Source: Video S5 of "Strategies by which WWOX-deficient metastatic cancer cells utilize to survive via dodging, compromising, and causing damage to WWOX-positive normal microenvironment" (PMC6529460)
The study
The authors study WWOX, a tumour suppressor protein, and how cells with or without it migrate and behave when they face other cells. Two cell populations are seeded in the two reservoirs of a culture insert (ibidi); lifting the insert out leaves a cell-free gap of about 500 µm (500 ± 50 µm), and the cells are then filmed by time-lapse microscopy.

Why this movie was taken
It is the same-genotype comparison for films in which knockout cells face wild-type cells. Mouse embryonic fibroblasts (MEF) lacking Wwox (Wwox -/-) were seeded on both sides, left and right, as the labels in the frames say, and cultured overnight before filming at 37 °C with 5% CO2. It is a single greyscale transmitted-light view; no fluorescent marker is described. One picture was taken every 10 min. No clock or scale bar is seen in the first and last frames, and many file frames are repeats. The paper mentions 2% serum for these cocultures, but the serum condition of this movie is not stated.

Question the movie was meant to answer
How do Wwox -/- cells from the two sides move in the gap, and how do they behave if they come near cells of the same genotype?

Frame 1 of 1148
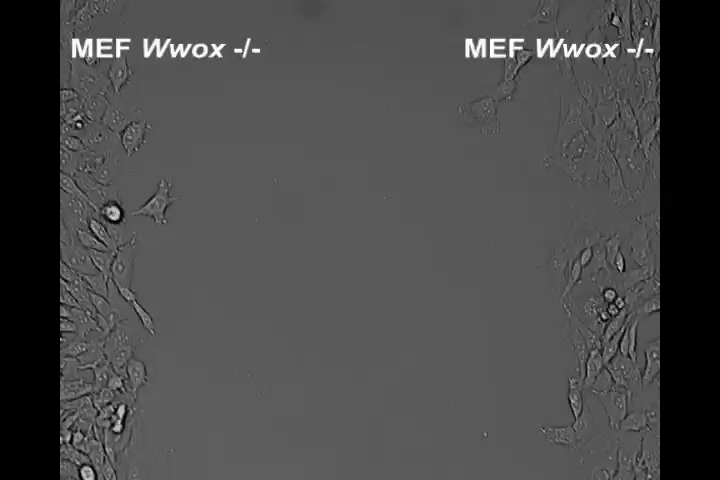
Two populations of mouse embryonic fibroblasts, both lacking the tumour suppressor Wwox, face each other across bare substrate exposed by lifting the insert. Fibroblasts generally crawl by pushing out actin-rich protrusions, gripping the substrate through integrin adhesions and pulling the rear forward by myosin contraction. Neighbours steer them too: in many fibroblasts, contact makes the protrusion collapse and the cell repolarise toward free space (contact inhibition of locomotion), through signals such as cadherins and Eph/ephrins. Because both sides share a genotype, this film tests how knockout cells advance and meet their own kind, a baseline for confrontations with wild-type cells.

At this point the two populations are still separate, and the middle of the gap holds no cells. Both fronts are ragged, with spindle-shaped and polygonal cells and gaps between some of them, as expected of mesenchymal cells rather than a tight epithelial sheet. A multipolar cell sits detached ahead of the left front, and a short chain reaches out from the upper right, so some cells have probably already started to migrate. The few rounded, refractile cells have largely let go of the substrate; they could be dividing or dying, and the cluster of small spheres on the right looks more like dying cells. Speed and direction cannot yet be judged.

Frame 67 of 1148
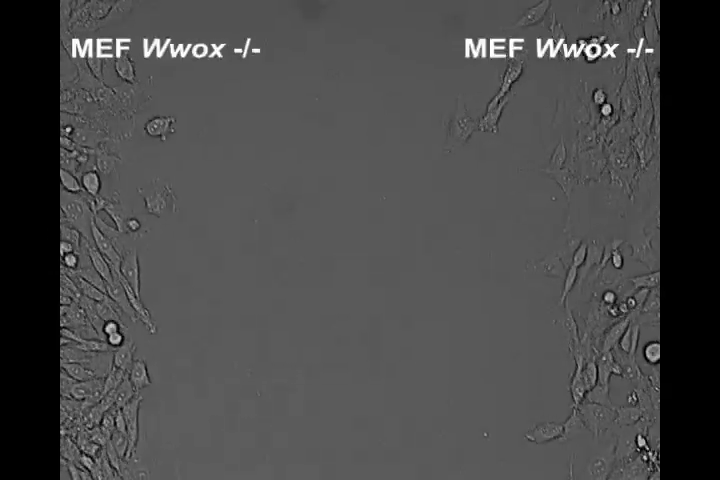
The knockout fibroblasts are dividing more visibly than they are closing the gap. The multipolar cell ahead of the left front balls up, elongates, pinches into two and flattens again into thin, faint material in which the daughters are hard to separate. A cell in the upper right chain rounds, splits and respreads too, and a left-front cell now appears as a fresh doublet. In mitosis, cells generally dismantle most focal adhesions and stiffen their actomyosin cortex, then rebuild adhesions after cytokinesis, so a dividing cell temporarily stops crawling.

Migration is modest: one upper left cell pulls away from its neighbours, while both main fronts hardly advance. New pictures come only every five file frames, so this stretch covers about two hours and slow motility cannot be inferred.

The rounded cell beside the left scout turns lobed, then most of it flattens back within about half an hour, while one small sphere stays rounded at the front. That looks more like a division with one failed or discarded daughter than the death of the whole cell. The sphere cluster on the right never respreads, which suggests dead cells there.

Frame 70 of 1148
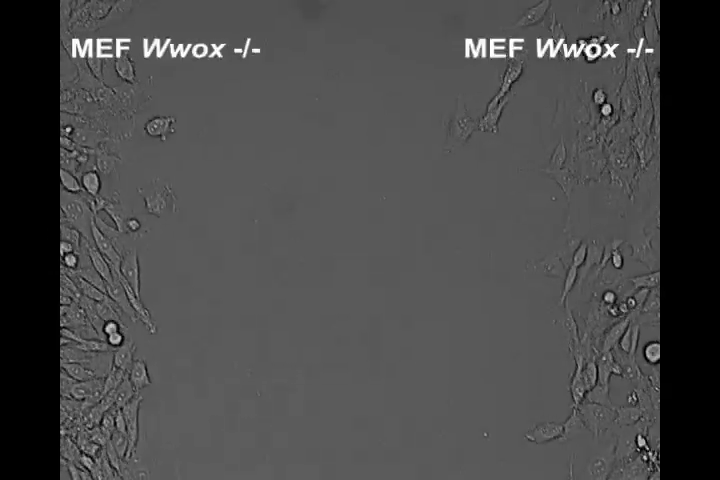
The knockout fibroblasts show no visible change over this interval, in either front or among the detached cells between them. The dividing doublet at the left front is the best clue to why: its two refractile daughters are still pressed together in exactly the same shape. Cells leaving mitosis normally reshape within minutes as the cleavage furrow tightens and adhesions re-form, so a doublet this unchanged, with equally still protrusions on its neighbours, most likely means that the file is repeating one 10-minute picture. The stillness therefore says nothing about a pause in migration or a stalled cytokinesis.

The populations remain well apart, so no contact between the left and right knockout cells has yet been tested. If the next new picture shows the doublet flattening, that would support a completed division.

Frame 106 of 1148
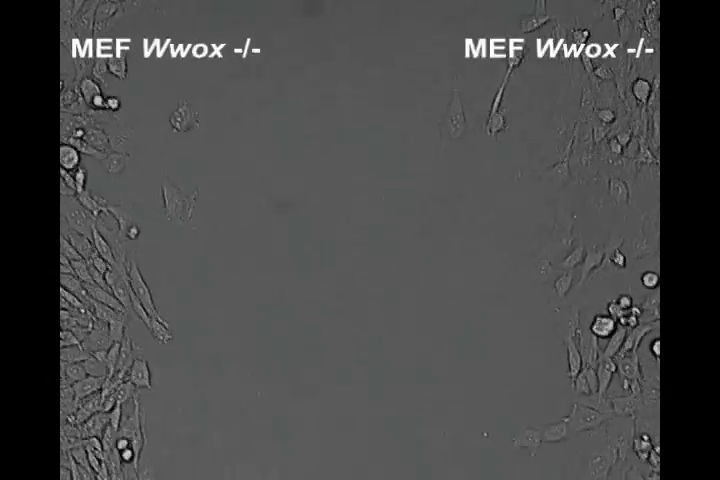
The knockout fibroblasts are now both moving and dividing. The left doublet flattens into its neighbours, confirming a completed division. Two more left cells, one near the top and one low on the front, round up and split into pairs, while a flat cell at the far right edge rounds in place, probably entering mitosis. Local cell cycling continues without much delay in the march.

Migration is led by loosely attached cells. Both left scouts crawl farther into the gap, the lower one spreading into a fan, and a left-front spindle also extends outward. The right front hardly advances, apart from a short file low down. In the upper right chain, a cell parts from the adjacent scout while a thin strand still joins it to the cell behind. Weak same-side adhesion or contact repulsion could explain this.

A large refractile cell appears beside the sphere cluster from one picture to the next, where only flat, granular material lay before. It stays rounded for over an hour, so it could be a big flat cell held in mitosis or a detached cell that has settled there. Left and right cells have not met.

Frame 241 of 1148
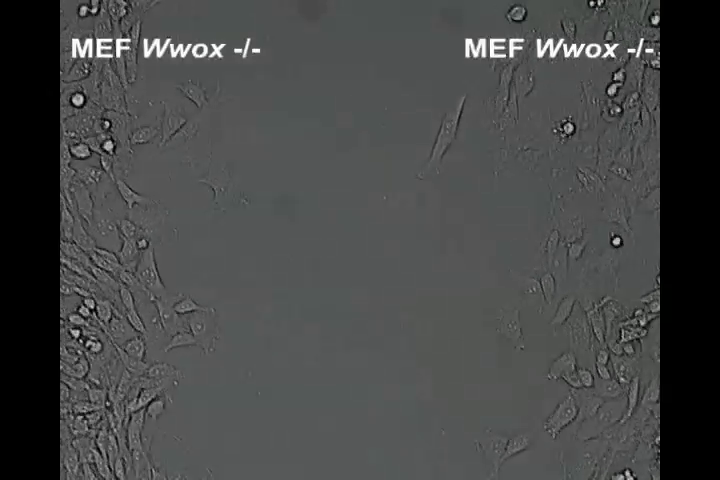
Both knockout populations now advance into the gap by loose, individual crawling while they keep dividing. The lower left scout takes the clearest migratory shape, a thin sheet spread toward the gap with a concave, tapering rear, as expected when actin assembly drives the front and myosin pulls the tail. It has moved further in. The left-front spindle tip becomes a small fan of spreading cells, and on the right, several cells now move out, one detaching, contracting for about half an hour and then flattening ahead of the rest. The right scout stays a long spindle and lengthens its gap-facing end.

The upper left scout rounds, splits and respreads, so division only briefly interrupts its crawling. Two doublets inside the right population also form and largely flatten. The large refractile cell beside the sphere cluster cleaves into several lobes, apparently more than two, which then mostly flatten; this fits mitosis, perhaps multipolar. A rounded, blebbed cell at the upper right looks apoptotic.

The two sides remain apart, so contact behaviour is still untested.

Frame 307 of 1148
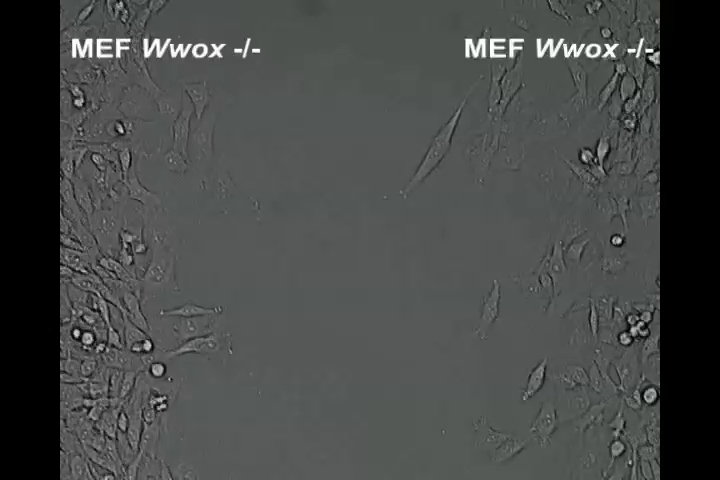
The knockout fibroblasts keep entering the gap as separate, elongating cells, with the fronts behind them moving less. The right scout stretches into a longer spindle, its gap-facing tip moving forward while a thin tail remains behind, which suggests protrusion is outrunning rear release. Two more right cells leave their neighbours as spindles. The lower left scout loses its concave fan shape and flattens until little but its nuclear region and advancing edge shows, so its polarity is remodelled as it moves. In the left-front group, one cell narrows into a spindle pointing into the gap, while its neighbours stay close by.

Proliferation continues: a left-front cell rounds and splits into two small daughters that stay rounded, and a lower right cell also rounds and divides. The blebbed upper right cell comes to lie against a neighbour, which rounds and apparently divides; the corpse may be stuck to it or engulfed.

The leading cells are closer, but the opposing sides still have not touched.

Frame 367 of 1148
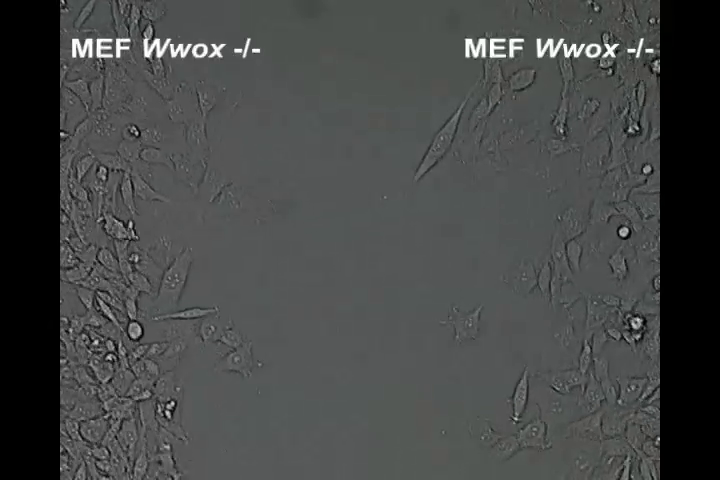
The knockout fibroblasts keep entering the gap, but each cell advances, stalls or turns on its own. The leading cell low on the left front pulls in its long tail, rounds up briefly and respreads farther out with two neighbours, as expected when myosin contraction frees rear adhesions. The spindle beside them makes no headway. On the right, the detached mid-gap cell moves inward but turns from a spindle into a ragged, multipolar cell, so it probably has competing protrusions. The right scout shortens, and its gap-facing tip withdraws with no opposing cell near. That cannot be contact inhibition across the gap; weak front adhesion or anchorage at its tail could explain it.

Division continues: a round left-front cell splits and its daughters flatten, most of the neighbouring bright spheres respread, and another cell rounds. The right sphere cluster instead collapses into a ragged clump, consistent with dead cells. The two sides still have not met.

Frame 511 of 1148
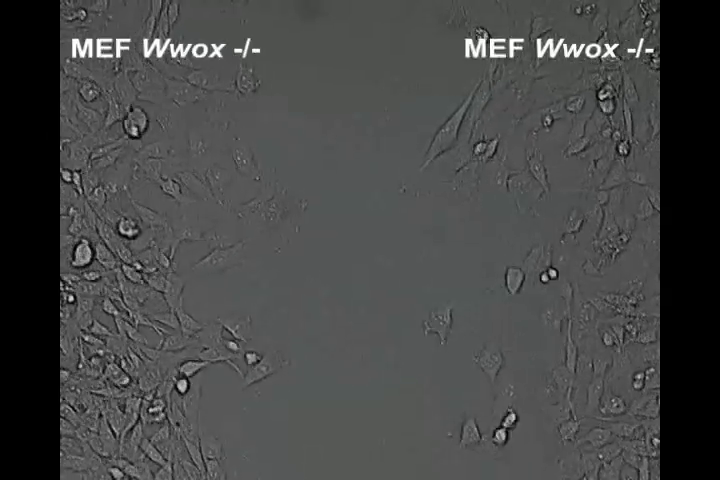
The knockout populations narrow the gap by crawling and by dividing at the front itself. On the upper left, a front cell rounds and cleaves into at least three pieces, probably a multipolar mitosis; they respread quickly as thin, faint cells. The left spindle that had stalled balls up and divides, then its broad neighbour does the same, so that stall may have been an approach to mitosis.

Below them, the left leaders move out still joined by drawn-out cells to the population behind. The smooth concave edge there suggests actomyosin tension along the linking cells. One leader rounds and splits at the very tip of this group, so two small bright daughters now sit there, one farther into the gap than the other. On the right, the lower spindle advances and broadens, while the multipolar mid-gap cell backs up before creeping inward, consistent with unstable polarity. The upper right scout barely advances.

One left cell contracts into a ragged body with blebs already around it, then stays lobed while others complete mitosis. Blebbing this early suggests death rather than mitotic arrest.

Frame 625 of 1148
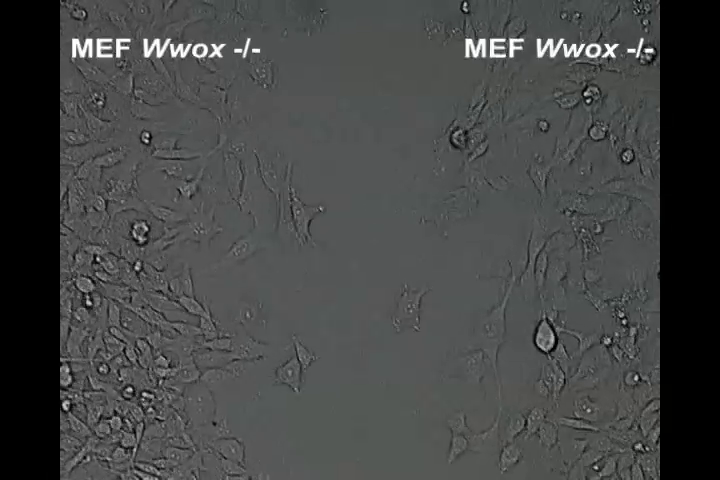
The knockout front is breaking up into small groups: the two lower left leaders lose their link to the population behind and crawl on as a multipolar pair, still touching each other. Behind them, the dense left cells line up as spindles pointing into the gap, which suggests loose streaming guided by crowding and neighbour alignment. Higher up, thin left cells contract into clearer spindles and a branched leader. The mid-gap right cell creeps inward despite its competing protrusions, so the sides are closer but have still not touched.

Division keeps supplying cells. The lower right front cell rounds and splits, and its daughters respread close together. A single large left cell cleaves at once into about four pieces, some of which then seem to fuse back, leaving two or three unequal rounded bodies. That fits a multipolar mitosis with incomplete cytokinesis, as expected of a polyploid cell.

The upper right scout dies. It is a long spindle in one picture and a shrunken, heavily blebbed body in the next, with no smooth mitotic rounding before it, as in apoptosis. A neighbour behind it still rounds, splits and respreads. The lobed left cell also never respreads, strengthening the death reading.

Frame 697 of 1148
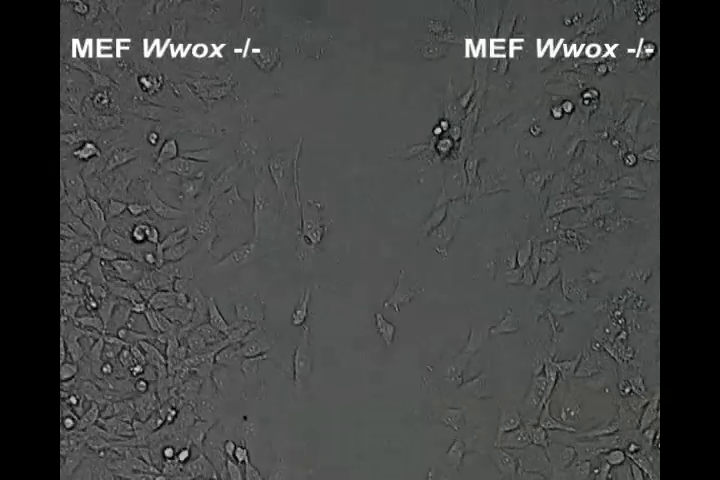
The knockout fibroblasts are now dividing out in the open gap, and mitosis itself places new cells nearer the opposing side. The multipolar mid-gap right cell pulls in its protrusions, rounds up and splits. Its daughters respread and separate, one moving closer to the left population, so division probably reset a polarity that had long been contested. Behind it, the lower right spindle also balls up, divides and flattens into faint daughters, as do a thin cell higher up and several left cells. An isolated cell can therefore cycle without neighbours.

The lower left pair lets go of each other and becomes two spindles lying roughly along the gap rather than across it, consistent with weak adhesion or contact repulsion between same-side cells. The upper left leader turns similarly, dragging a long thin tail.

The dead upper right scout stays a lobed, rounded body, and small bright pairs that form against it are neighbours rounding and splitting, so a corpse does not stop cells beside it from cycling. The lobed left cell never respreads. Left and right leaders are nearer, but still have not touched.

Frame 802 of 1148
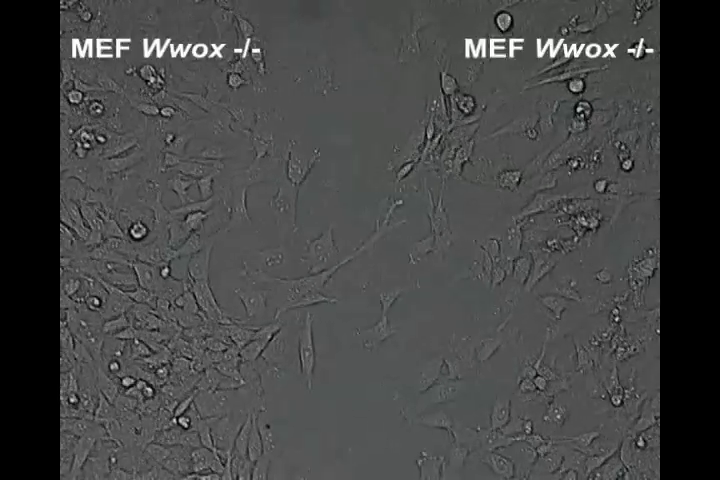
The knockout populations now come close to meeting, because a left leader sends an extremely long, thin process diagonally across the gap. The upper cell of the separated left pair turns from lying along the gap and lengthens steadily toward the right side, its forked, beaded tip ending near the upper right spindles. Protrusion outrunning rear release could produce this stretch; microtubules probably support it. Contact is not resolved and no recoil is visible yet, so contact inhibition remains untested. Its flat body lies against the left front, which has drawn into a point beside a smooth concave edge, probably under tension.

Division brings the right side closer too: a cell rounds in the open gap and respreads, probably as two cells, near that process, and another rounds and splits lower down. In the upper right cluster, cells born beside the dead scout stretch into spindles, while its remains stay rounded and lobed. On the left, two large round cells divide. The second shows three lobes, one part flattening at once while another stays round for about another hour. The older lobed cell never respreads.

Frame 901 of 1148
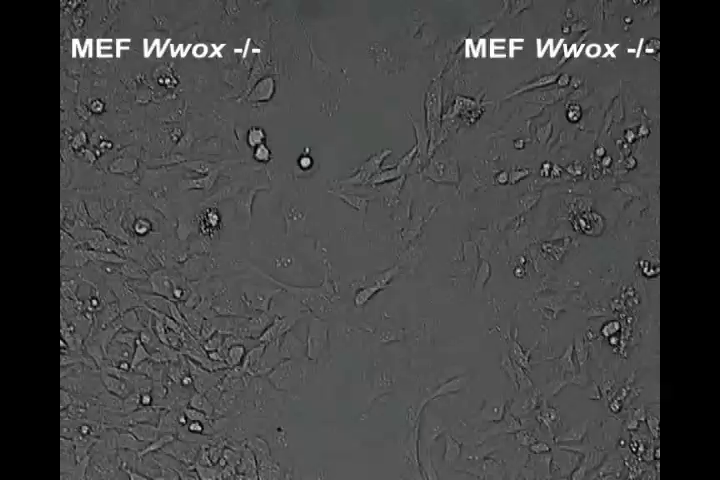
The first left-right encounter happens here, and it ends with the left cell withdrawing its arm. The fork of its process that comes up against the upper right spindles shrinks back within about half an hour. The other fork stays stretched beside a faint right-side spindle for over an hour, then shortens, and between two pictures the whole process disappears, leaving a bright bead at its base beside the flat left cell body. In contact inhibition of locomotion, touching protrusions collapse and tension across the contact can release suddenly [PMC4761371]. This fits, although touching membranes cannot be resolved and weak tip adhesion on an overstretched arm would look similar. An arched mid-gap cell, probably from the right, gathers into a teardrop at the same time. Nearby upper right spindles keep pushing into the gap as a loose group, so any repulsion is local.

Division continues at the left front. The cell at its pointed tip rounds, splits and respreads. The branched upper left leader also divides: one daughter is already flattening while the other is still a sphere. A neighbour forms a fresh doublet.

Death also continues: a newly rounded left cell turns ragged and granular, probably blebbing apoptosis, and the dead upper right scout crumbles into granular debris.

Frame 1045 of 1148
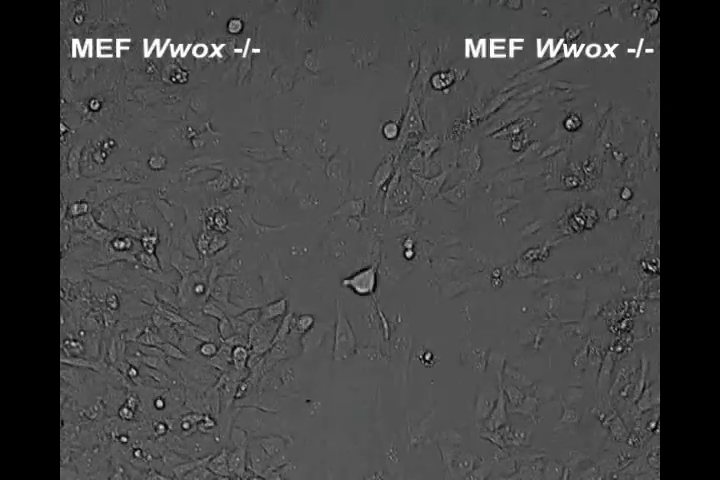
The two knockout populations now begin to merge across the upper gap, and division helps build the bridge. The tip of the right spindle group forms a small bright doublet and flattens; a large cell behind it rounds, splits and respreads. On the left, the last rounded daughter of the former leader flattens beside its sister, which puts thin left cells almost against the right group. Left and right cells lie so close that origins blur, with no clean boundary and no long arm snapping back here, so any contact repulsion is too weak or too local to keep the sides apart.

The teardrop cell in mid-gap flattens among other thin cells. Later a broad, flat cell there, anchored by long arms, pulls up into a thick, refractile triangle, probably contracting toward mitosis or losing adhesion.

The lower gap stays open: the right spindles there seem to fall back without touching opposing cells, consistent with unstable polarity. Inside the left population, some cells divide, while two lobed cells fail to respread, suggesting delayed mitosis or death.

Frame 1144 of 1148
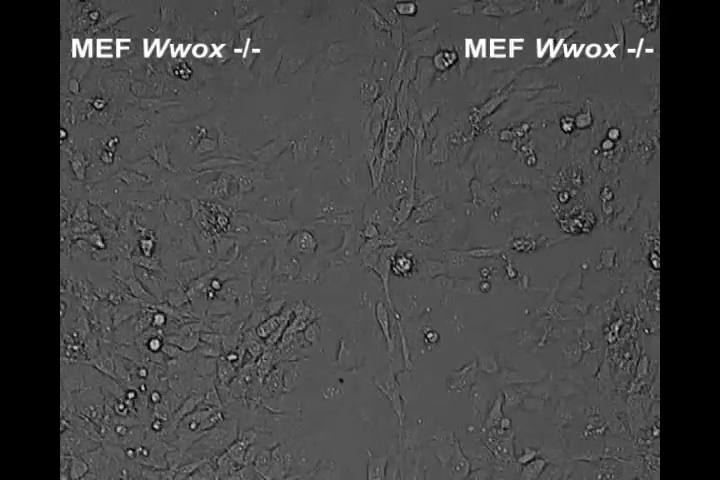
The two knockout populations now share a loose seam along the upper mid-gap, with cells that had pointed across the gap increasingly lying parallel to it. Dividing cells help build it: two rounded cells in the upper bridge split, and their daughters respread into a bundle of long spindles, while the bright doublet below flattens. Steric contact and short-lived adhesion between elongated fibroblasts probably align them this way; contact-guided turning of protrusions could do the same. No sharp recoil or clean border appears, although individual origins are lost.

The refractile triangular cell was entering mitosis. It becomes a smooth ball, then cleaves into what look like three daughters strung along the midline, probably a multipolar division. Two lower ones stretch into spindles reaching toward the still-open gap. At the place of the uppermost, a granular, heavily blebbed ball appears from one picture to the next and persists, so that daughter probably dies soon after birth.

At the lower left front, two doublets flatten into a compact, thick-edged cluster that barely advances. A paler cell in the left-centre rounds late, probably entering mitosis, and another on the seam beside the dead cell rounds and splits, so cycling continues despite crowding.

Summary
Fibroblasts cross free substrate by protruding, gripping and hauling the rear forward, and division adds cells. A new picture comes about every five file frames, so one file frame is about 2 min and the film runs about 38 h, plus any pictures missing at three joins (near frames 71, 241 and 991). At frame 1 the two Wwox -/- populations faced each other across an empty gap. By frames 106-241, loosely attached scouts led both sides while the main fronts lagged and cells kept dividing. By frame 511 (about 17 h) the longest cell-free stretch had fallen to roughly half, with leaders stalling, turning or backing up. Between frames 625 and 697 a mid-gap cell rounded, split and respread, so division itself placed cells farther out. At frame 802 a left leader stretched a very long process toward the right spindles; by 901 it had met them and been withdrawn. The sides mingled in the upper gap by 1045, and by 1144 a loose seam of spindles lay along the midline, with the lower gap sparsely occupied and still partly open. Rounded, blebbed cells and granular clumps, probably dead, accumulated throughout.

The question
The movie answers this partly. Movement is clear: knockout cells enter the gap individually or in small, short-lived groups, with changeable polarity (frames 106-802). Much of the filling comes from division as well as crawling; related work reports that 2% serum does not support division of such cells (PMC8211909), so this film may have used richer medium. Behaviour on meeting is mixed. At the first encounter (about 811-895) one fork of the left leader's process shrank near the right cells and the rest later snapped back to its own cell, as contact inhibition would predict, though overstretching could do the same. From 901 to 1144 left and right cells nevertheless come close, intermingle and align along a shared seam, with no clean border or general retreat. Repulsion within this genotype is therefore at most local. Thin, faint membranes hide actual contacts, and origins become lost. Without wild-type cells in view, nothing here can be attributed to Wwox loss.

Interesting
1. Division may reset polarity. The multipolar mid-gap cell dithered, divided, and its daughters separated, one moving toward the left side (frames 511-697). Mitotic rounding could erase competing protrusions. Confidence is low to moderate, from few cells. Test: track direction before and after division, with and without cell-cycle arrest.

2. Several large cells appear to divide into three or four at once (frames 115, 411, 531, 765, 1067), one with partial re-fusion and one with a daughter that probably died within an hour. In other work, late-passage Wwox -/- MEFs lose p53 function and show genome instability and more apoptosis (PMC10613160), and tetraploid MEFs lacking p53 divide multipolarly far more often (PMC3208627). Polyploidy is a guess here, and passage number is unknown. The migrating upper right scout also died, without dividing (frame 547), so faulty mitosis cannot explain every death. Test: image H2B and tubulin reporters with a caspase-3/7 dye in knockout, wild-type and Wwox-restored cells.

3. One process collapsed after meeting the other side (frames 811-895), yet later cells settled into a seam and turned parallel to it (frames 1045-1144). Contact inhibition at thin tips followed by steric or contact-guided alignment in crowded cells could explain both. The collapse is a single case; the alignment is clear in the upper gap. Test: label each side differently, measure orientation and protrusion lifetime at contact, and perturb N-cadherin, ROCK or Eph signalling.

